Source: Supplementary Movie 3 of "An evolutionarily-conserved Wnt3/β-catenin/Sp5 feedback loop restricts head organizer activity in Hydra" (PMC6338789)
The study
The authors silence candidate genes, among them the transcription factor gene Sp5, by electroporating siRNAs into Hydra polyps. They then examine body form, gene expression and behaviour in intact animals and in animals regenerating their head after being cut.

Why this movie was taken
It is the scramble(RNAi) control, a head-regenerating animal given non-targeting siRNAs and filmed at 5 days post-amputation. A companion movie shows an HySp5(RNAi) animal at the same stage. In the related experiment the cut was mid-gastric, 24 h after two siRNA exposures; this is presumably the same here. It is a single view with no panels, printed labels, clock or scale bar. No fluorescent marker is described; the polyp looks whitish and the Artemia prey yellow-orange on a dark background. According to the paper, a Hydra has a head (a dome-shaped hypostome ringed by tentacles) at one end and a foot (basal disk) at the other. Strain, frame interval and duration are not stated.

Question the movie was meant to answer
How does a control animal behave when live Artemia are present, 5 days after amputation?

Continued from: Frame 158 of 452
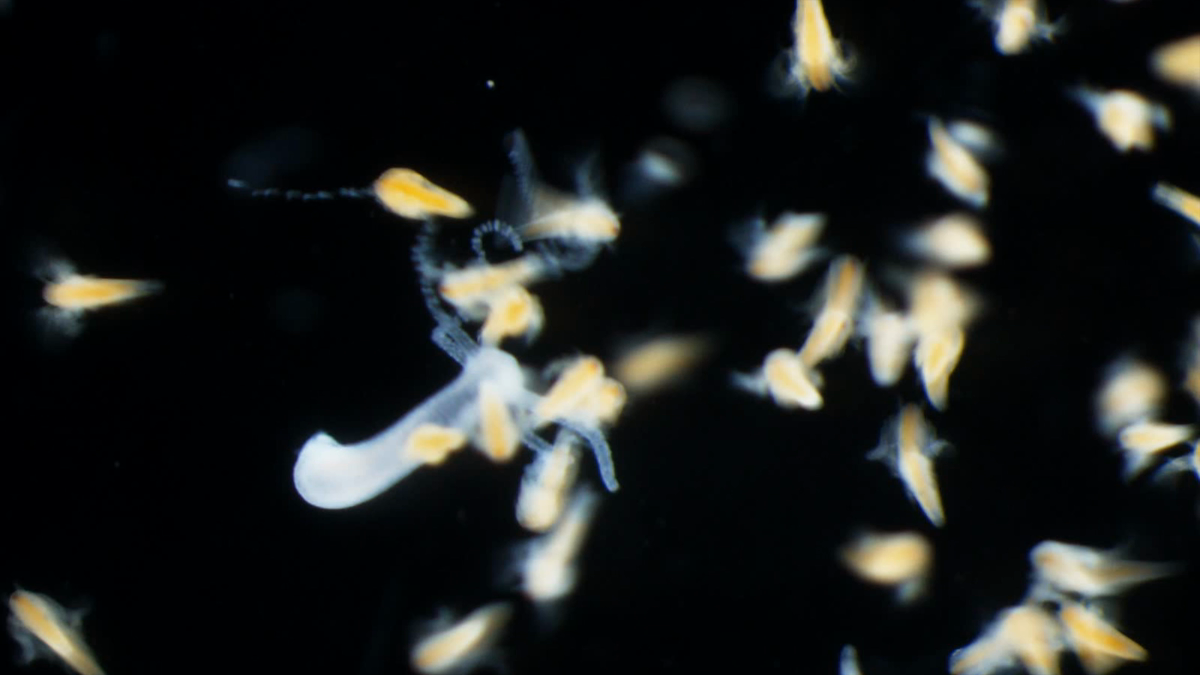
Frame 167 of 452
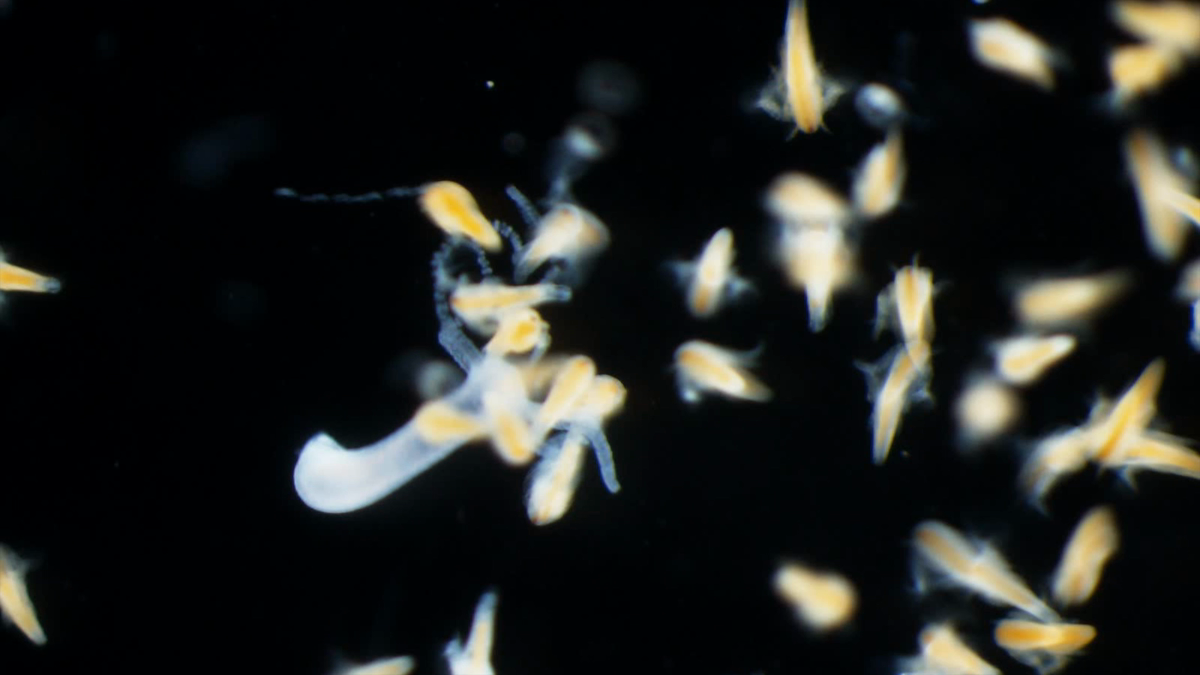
The polyp keeps gathering its catch around the head, with transport continuing in several tentacles but no visible swallowing. The far-side tentacle draws its nauplius steadily inward. Its beaded outer stretch keeps roughly the same length while the part nearer the head arches more tightly, so bending or contraction of the inner part probably moves the load. The upward tentacle's tip sinks further, although its tight coil opens, and the nauplius beside it stays, supporting capture there. The two at the small process also edge headward.

The foot-side nauplius slides up the column toward the tentacle bases, partly correcting its earlier misplacement. Below the head, one nauplius stays while its neighbour swims away, suggesting that only the first is tethered. A blurred nauplius drifts across the packed pair, perhaps at another depth.

The bare downward tentacle stays still while others haul, so muscle activity remains uneven. The column barely moves, and prey now hide much of the hypostome, leaving mouth opening unresolved.

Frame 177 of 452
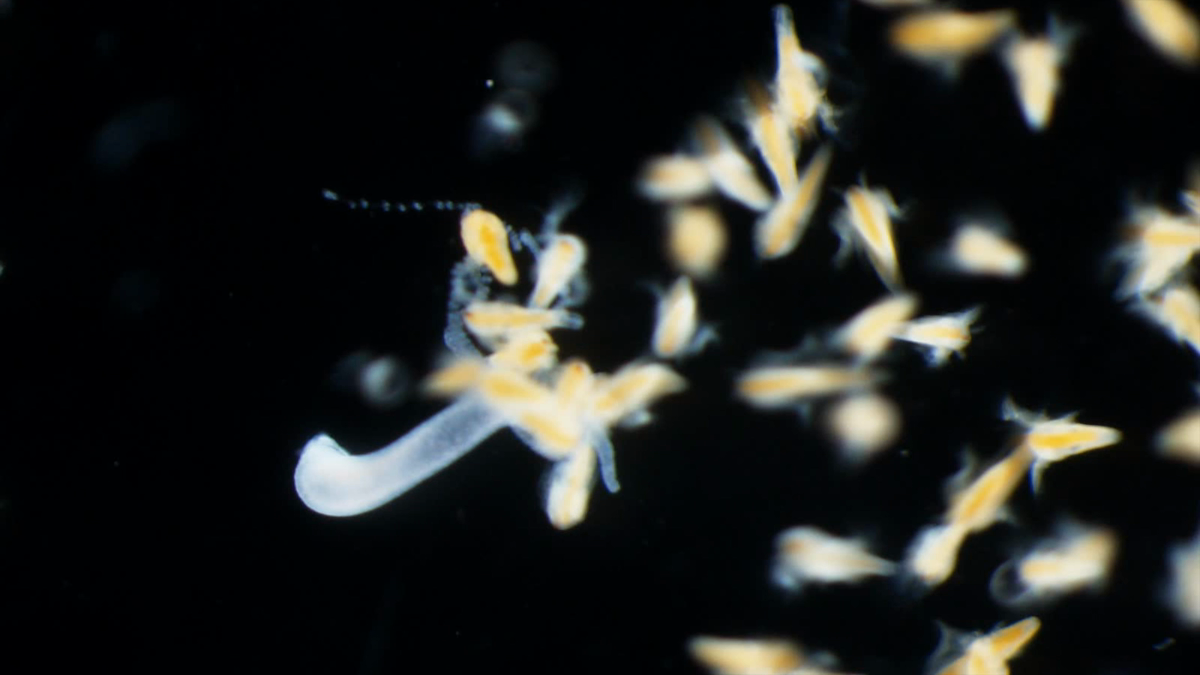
The polyp now gathers one captive right onto its head while two tentacles haul, though swallowing still cannot be seen. The foot-side nauplius leaves the column and ends lying across the head dome beside the other captives; a tentacle pulling it is likely, but none is visible on it. The blurred swimmer that had drifted over the packed pair crosses the head the opposite way, probably at another depth, and comes out on the far side. The two overlap midway, so telling them apart rests on their courses and sharpness.

The far-side tentacle brings its nauplius steadily headward. Its outer stretch hardly shortens and keeps separate beads, probably battery cells, while its inner arch becomes crumpled and crowded. This supports my earlier reading that contraction or bending of the inner part moves the load. The upward tentacle's tip sinks too, and the nauplius beside it descends along with it, strengthening that capture.

A free swimmer reaches the packed pair, too recently to call caught. The bare downward tentacle and the column stay still. Prey now cover the hypostome, so mouth opening cannot be judged.

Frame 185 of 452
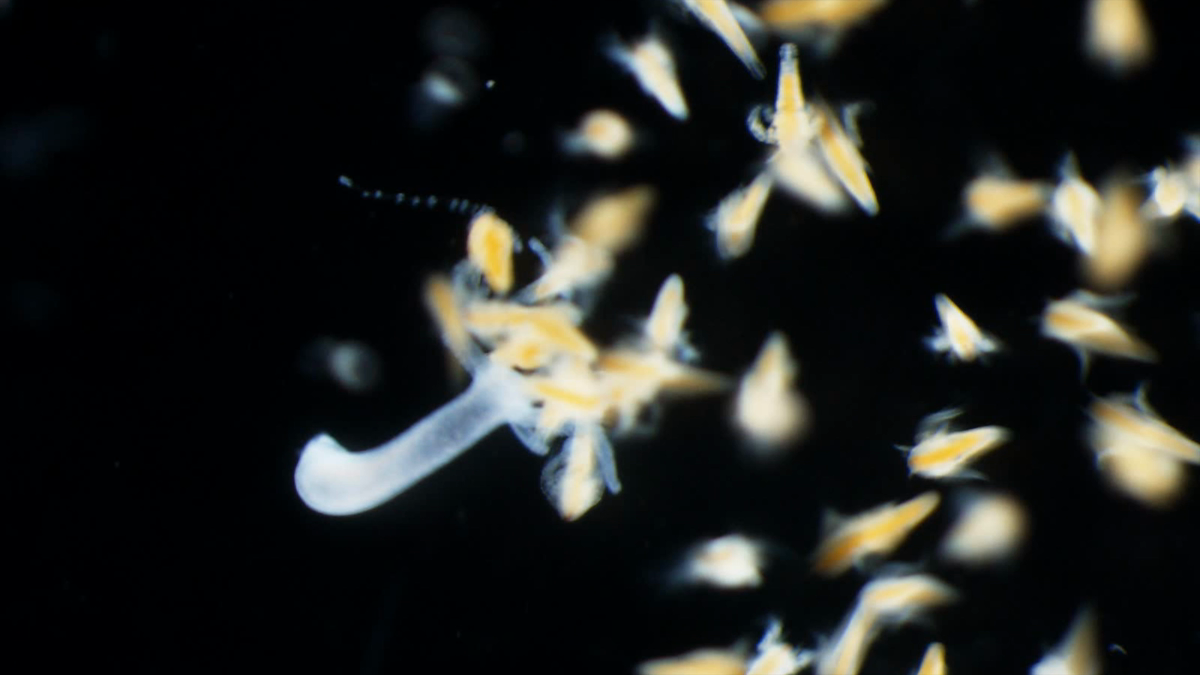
The polyp keeps holding its catch while more prey reach the head, but it shows no sign of swallowing. The foot-side nauplius stays on the head, merging with the other captives. The blurred swimmer that came out on the far side turns upright and lingers over the inner arch of the far-side tentacle. No tentacle is seen pulling on it, so it is probably loose at another depth, though brief contact is possible.

The far-side tentacle's prey barely advances, and only its beaded tip creeps inward, so the haul noted earlier has slowed. Beside the upward tentacle the held nauplius twists in place, still not visibly paralysed.

The swimmer at the packed pair turns but stays, making capture more likely. Another arrives from the swarm and ends overlapping the pair, while a blurred one drifts over the upward tentacle; neither is yet proved caught.

Prey shift off the head end, exposing its junction with the column and a curled tentacle below, but the mouth remains hidden. The column stays still, with no bulge to suggest ingestion.

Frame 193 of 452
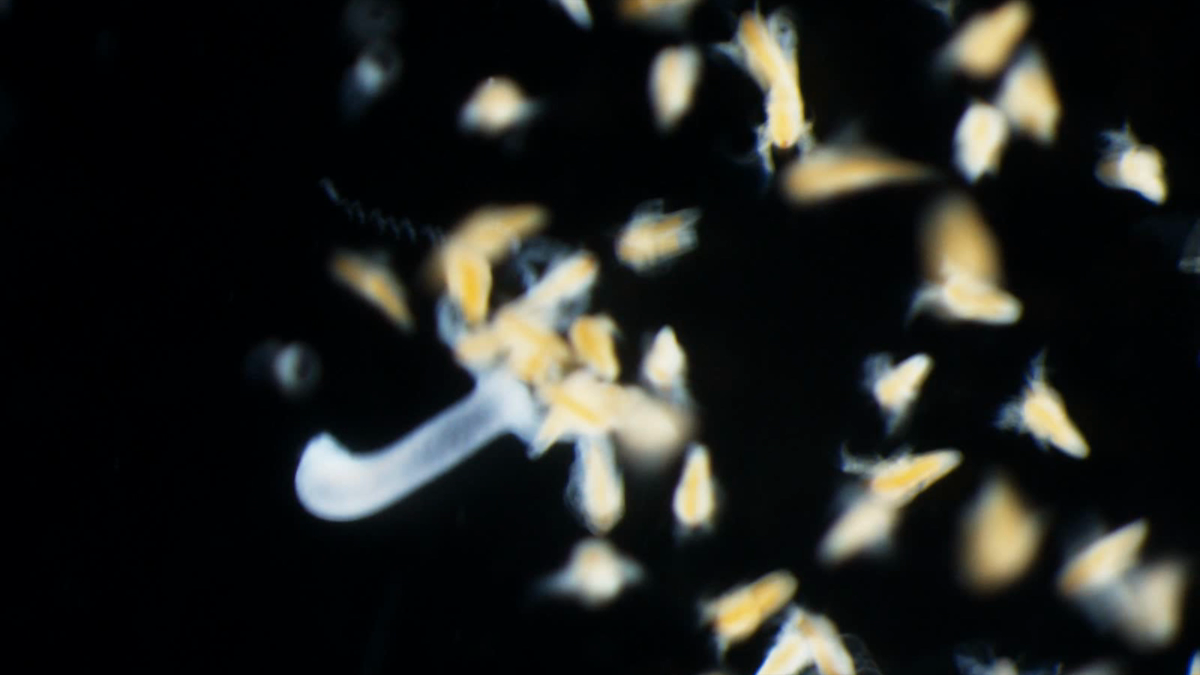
The polyp keeps its hold on its catch while loose swimmers come and go around the head. The blurred swimmer that lingered over the inner arch of the far-side tentacle backs out and moves away into open water. It was never seen to be tethered, so this is probably another near miss rather than an escape, although a few threads could have held it briefly and let go. Prey close to the head are therefore not necessarily captives.

The far-side tentacle resumes hauling: its nauplius moves visibly closer to the head while the tip barely shifts, again placing most of the shortening or bending in the inner part. The beaded outer stretch ends up wavy and smeared, probably shaken by the struggling prey, though contraction could contribute.

The nauplius at the upward tentacle stays. Near the packed pair one swimmer appears just outside the cluster, possibly the recent arrival leaving, while blurred ones overlap the group without proof of capture. The column remains still, and mouth opening and swallowing remain unseen.

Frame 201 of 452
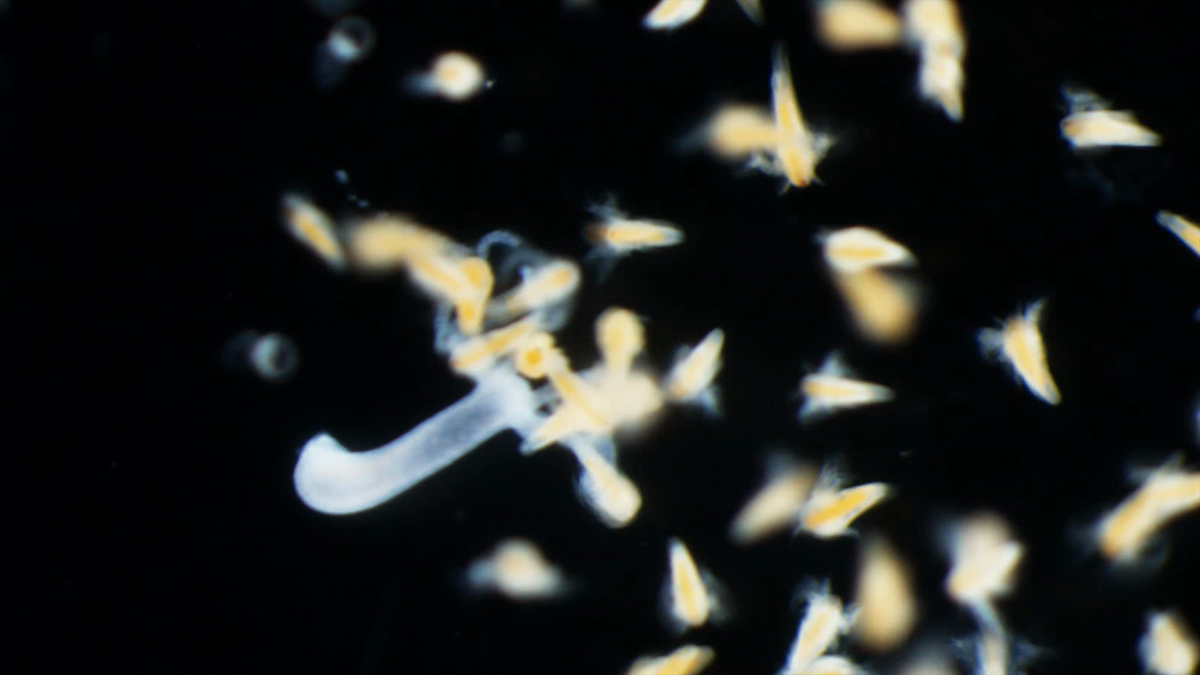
The polyp still holds a tight cluster of prey around its head, without visible swallowing. The swimmer that backed out on the far side keeps moving away, and another beside the packed pair edges outward, so neither was firmly caught. The lowest nauplius swings outward while its inner end stays with the cluster, as expected if nematocyst threads or a tentacle hold it there. Continued turning suggests that several captives are not yet paralysed.

A small arched tentacle becomes clearer among the prey above the head. It is probably part of the upward tentacle, curling by contraction of its epithelial muscle processes, but some of this may be uncovering as a blurred nauplius moves off. That nauplius then covers the far-side tentacle's outer stretch, so the few beads left showing do not establish further shortening.

One nauplius now lies end-on at the head and remains so, perhaps turned by tentacles or its own struggling. It could be near the mouth, but the hypostome is hidden. The column stays still and shows no bulge.

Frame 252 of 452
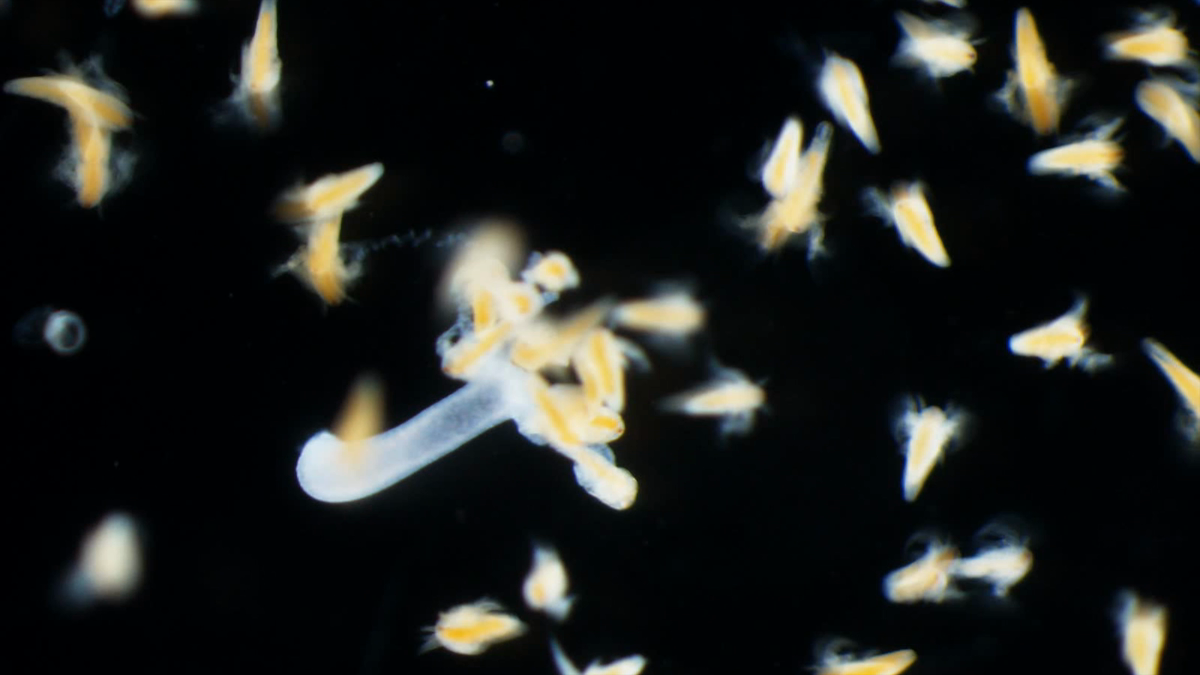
The polyp shifts mostly from hauling to holding, but the small arched tentacle above the head probably adds a capture early on. A swimmer meets it, turns sharply and stops; the arch then straightens and sinks from view, and the nauplius stays at the cluster's upper edge for the rest of the interval. Nematocyte discharge followed by contraction of the tentacle would explain this, although the tentacle may also slip behind prey.

Most captives stay against the head while free nauplii circulate past, as expected of prey tethered by nematocyst threads. The prey from the far-side tentacle stays close to the head, and the lowest nauplius keeps its place. Captives mostly shift in place, so partial paralysis by venom is possible.

The far-side tentacle's outer stretch is uncovered as a swimmer leaves, still long and with separate beads. Its load thus reached the head without the whole tentacle contracting, supporting work mainly by the inner part. Late on, this stretch swings as two nauplii meet its tip, too recently to call a capture.

The column stays still and unbulged, so swallowing remains unseen with the mouth hidden.

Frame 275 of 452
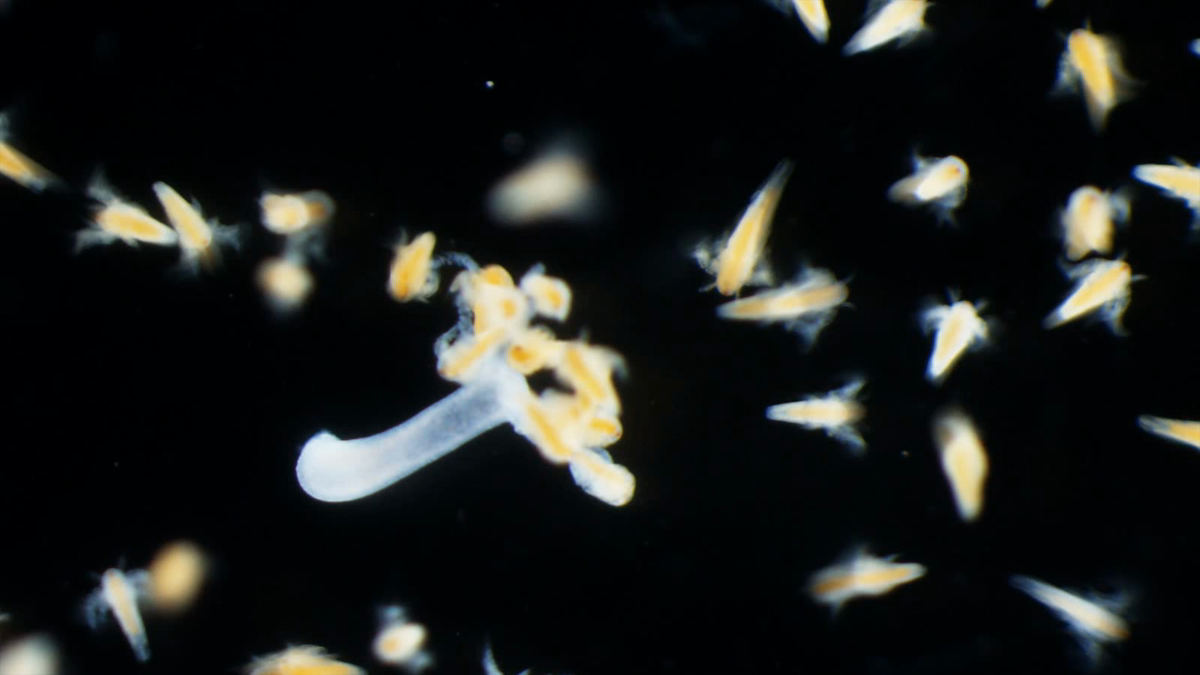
The polyp is still catching prey while its head is already loaded. Of the two nauplii that met the far-side tentacle's tip, one swims off and the other travels headward, quickly at first and then more slowly, ending just outside the cluster as the tentacle's exposed stretch shrinks to a short remnant beside it. This coupled movement makes the new capture likely. My earlier emphasis on the inner part was too narrow: this time the outer stretch itself shortens, probably by contraction of its epithelial muscle processes, though some may be tucked behind prey. Nematocytes there apparently remained available after the first catch.

Most captives keep their places, including the lowest nauplius, and move less than the free swimmers, consistent with tethering and perhaps partial paralysis. A blurred nauplius crosses the head and continues into open water, so it was probably passing at another depth rather than escaping. The column stays still and unbulged, and with the mouth hidden, swallowing is not evident.

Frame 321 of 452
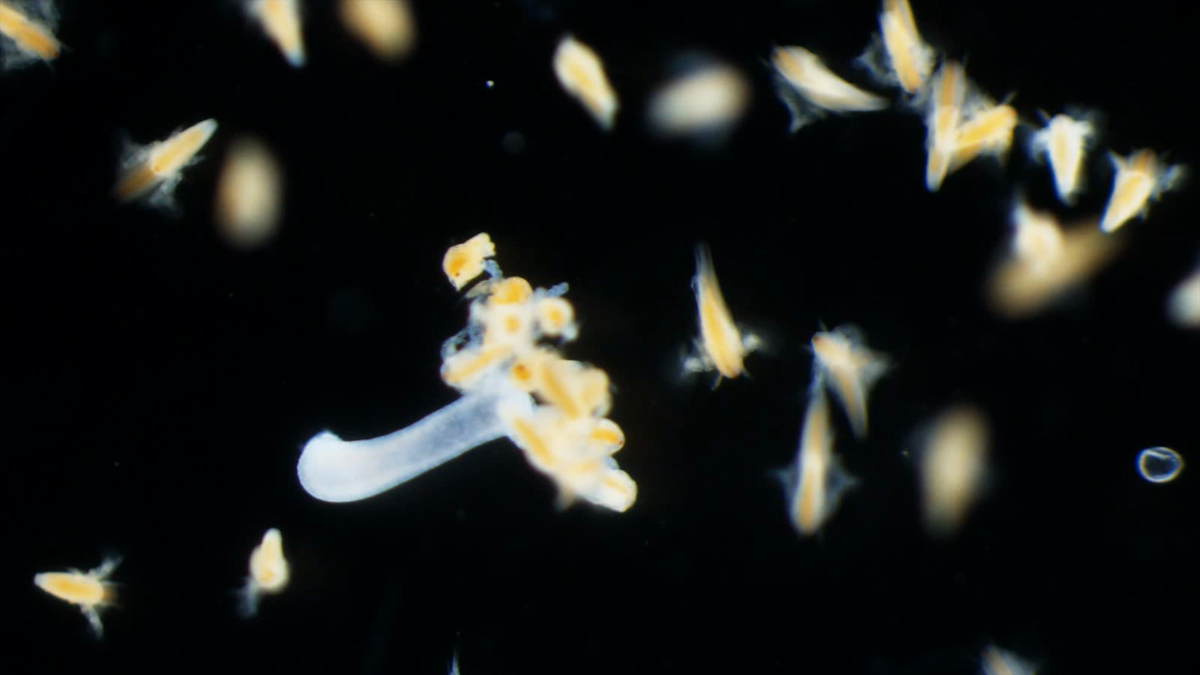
The polyp is packing its catch more tightly against the head while still taking prey, so feeding remains at the gathering stage. On the prey-facing side, the gap between captives closes as the outer ones are drawn inward, probably by tentacles contracting beneath them, though struggling prey could also shift this way.

The far-side tentacle's latest nauplius stays tethered, strengthening that capture. It turns in place, creeps headward, then swings quickly over the top of the cluster with the short tentacle remnant still beside it. Contraction or bending of the tentacle would explain this, perhaps helped by the prey's kicking. A beaded fragment also shows above the cluster, probably a tentacle coiled among the prey.

A free nauplius swims up from below and stops against the lowest captive. This may be a further capture, but it has not stayed long enough to call.

The column stays still and unbulged, and the hypostome remains buried under prey, so neither mouth opening nor swallowing can be confirmed.

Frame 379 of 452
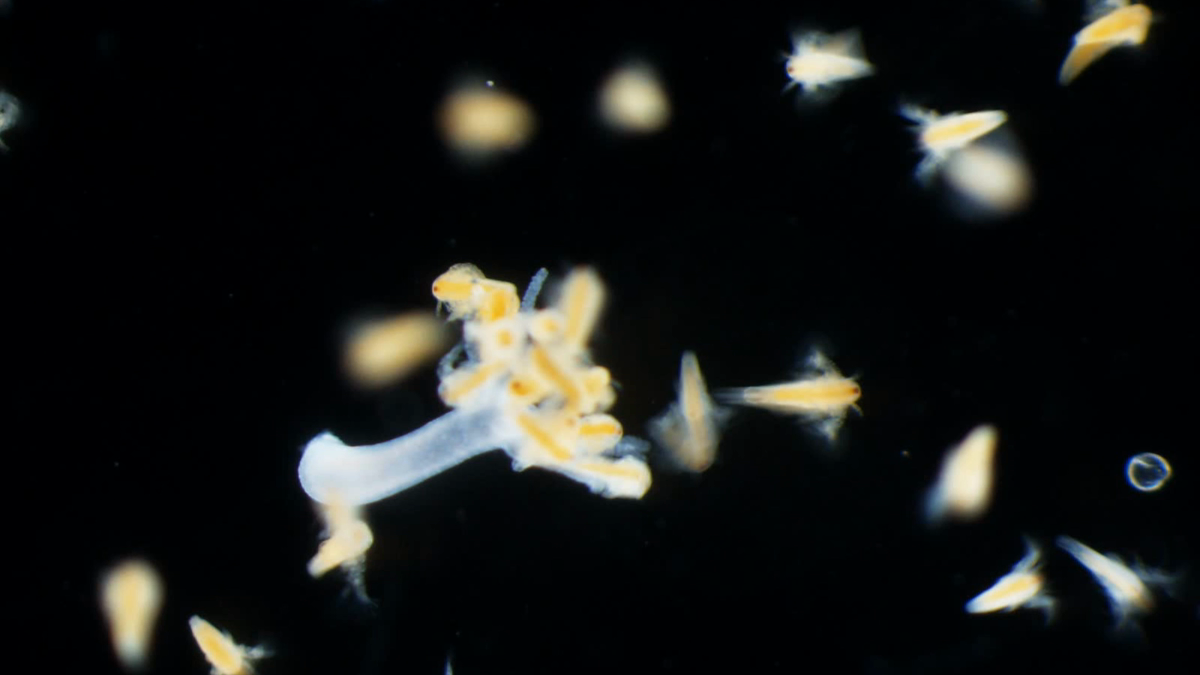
The polyp is mostly holding its catch, with a little more gathering and no visible swallowing. The far-side tentacle's latest nauplius tips over and settles gradually onto the cluster, probably as the short tentacle remnant pulls it in. Most other captives keep their places while free nauplii cross the field, as expected if nematocyst threads and coiled tentacles hold them.

A beaded tentacle end, barely visible among the prey before, now projects above the cluster. It may be re-extending as its epithelial muscle processes relax, or emerging from behind shifting prey.

The nauplius I flagged as a possible capture at the lowest captive swims away, so it was not firmly held. It travels beneath the column and meets another nauplius near the foot, too recently to tell contact from overlap. Others pass close to the head without sticking; with most tentacles drawn in, the polyp probably reaches less water.

The column remains unbulged and the mouth hidden.

